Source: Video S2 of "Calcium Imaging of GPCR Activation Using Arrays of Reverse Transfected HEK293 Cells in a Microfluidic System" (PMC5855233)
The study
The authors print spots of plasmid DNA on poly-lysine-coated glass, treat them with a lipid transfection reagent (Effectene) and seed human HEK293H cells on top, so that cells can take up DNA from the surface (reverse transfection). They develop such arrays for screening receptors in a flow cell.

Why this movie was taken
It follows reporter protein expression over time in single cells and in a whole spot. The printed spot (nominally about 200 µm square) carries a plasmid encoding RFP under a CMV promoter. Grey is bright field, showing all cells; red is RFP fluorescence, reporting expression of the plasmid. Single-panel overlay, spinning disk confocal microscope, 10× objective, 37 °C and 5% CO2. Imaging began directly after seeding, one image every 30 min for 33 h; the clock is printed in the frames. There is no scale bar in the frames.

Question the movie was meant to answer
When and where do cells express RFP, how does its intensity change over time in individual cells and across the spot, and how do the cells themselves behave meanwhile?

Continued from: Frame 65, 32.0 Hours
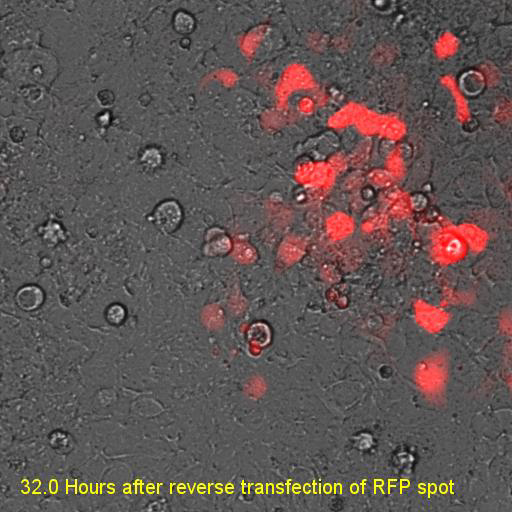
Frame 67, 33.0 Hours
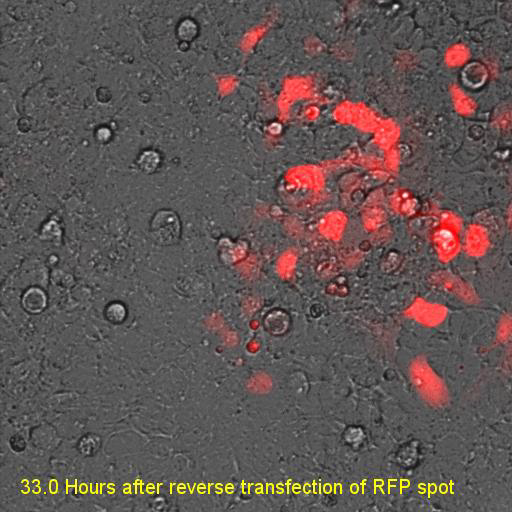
RFP-expressing cells end the movie still motile, probably still dividing, and unevenly loaded with reporter. In the main group, the lobed, granular cell draws out toward its neighbours by 32.5 hours, making early stress less likely, then becomes a bright cap around a clear, debris-containing body at 33.0. The bar bends down to meet the cell beneath it, while the right-hand pair separates. The taut strip at the upper right shortens into a teardrop, probably by contraction after one end let go.

Among the dim lower-left expressers, one of the two bodies seen at 32.0 is a smooth disc then and at 32.5, and becomes two joined, equally faint lobes at 33.0. Its total RFP changes by only about a tenth. Rounding followed by symmetrical pinching, as in the cells that split at 23.5 and 27.5, makes division the likeliest reading. Small RFP-filled bodies that lay loose here by 30.5, then clung to a round cell, come away from it; they are probably fragments of another, dying cell.

The left layer is still dark after 33 hours. Expression thus remained local, most likely set by the printed DNA, with dose and nuclear entry probably setting each cell's level and movement blurring the edge.

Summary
HEK293H cells settle on printed DNA-lipid complexes, take some up, and make RFP if plasmid reaches the nucleus. Uptake and nuclear entry are not visible here; RFP reports only the last step. Cells are mostly round at 0 h, spread unevenly over the first hours, and form a nearly continuous layer in the lower field by 8 h. The first convincing expresser appears at 4.0 h and is strong by 4.5 h. It fragments from 9.0 h and is no longer recognisable by 15.0 h. Attached cells take over from about 10 h: some brighten over hours, while others stay dim. Resolvable RFP signals rise from about 6 at 8 h to 19 at 17 h, 33 at 23 h and about 45 at 28-33 h, while bright ones go on rising to the end. Throughout, expressers contract, re-spread, move and exchange contacts, probably through adhesion turnover and actomyosin tension. Many rounded cells recover, a few dim ones probably divide (22.5, 23.5, 27.5 and 33.0 h), and some bright and some dark cells break up. The left layer stays dark to the end.

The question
The movie answers this partly. Timing is fairly clear: convincing RFP is absent through 3.5 h, begins at 4.0 h, and new expressers keep appearing for most of the movie. Location is clear as a local patch, dark to its left, but the printed edge is unmarked, the patch reaches the field's right edge, and cells move. Across the patch, the RFP-positive area grows from about 2% of the field at 8 h to 11% at 23 h and 19% at 33 h, with little gain after 31 h. Single-cell kinetics are the weakest part. All cells brighten about twofold together at 12.5 h and then fluctuate together until about 16 h, which is probably an imaging effect. By 33 h about a third of bright-cell pixels are at the display ceiling, so brightness in the strongest cells is underestimated. Contraction, overlap and uncertain tracking add to this. Some trends survive: a dim flat cell about doubles its total RFP from 17.0 to 19.5 h while the field is steady. Cell spreading, movement and reversible rounding are well shown; divisions are plausible but no chromosomes are seen.

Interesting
Some of the brightest expressers fragment (9.0-12.5 h; 17.5-19.0 h). Heavy lipid-DNA or RFP load may be toxic. I am fairly confident of the fragmentation but not of its cause, since dark cells also fail. A caspase reporter with RFP, empty-plasmid and no-DNA spots at several doses would separate these causes.

The first expresser turns on by 4.0 h without a visible division, while many other cells light up hours later. In HeLa and U2OS cells, RFP from transfected plasmid appeared only after mitosis, mostly 2-5 h after chromosome separation [PMC8776997]. That would need a division near seeding here, with later cells waiting for theirs. Confidence is low, because 30-minute steps could miss a division and HEK293H cells may differ. Labelled plasmid, a chromatin marker and cell-cycle arrest would test this.

A few dim expressers become smooth discs for about an hour and then open into two equally dim lobes (clearest at 23.5 and 33.0 h), with total RFP nearly unchanged. They are probably dividing and sharing their RFP; I am moderately sure. If so, division adds expressing cells without new transfection. A chromatin marker and shorter intervals would test this.

Expressers can dim simply by spreading: two cells that flattened between 23.0 and 24.0 h lost brightness while their total RFP held within about a tenth. I am fairly sure for these two. Z-stacks with an inert volume marker would extend this to the brighter, saturated cells.

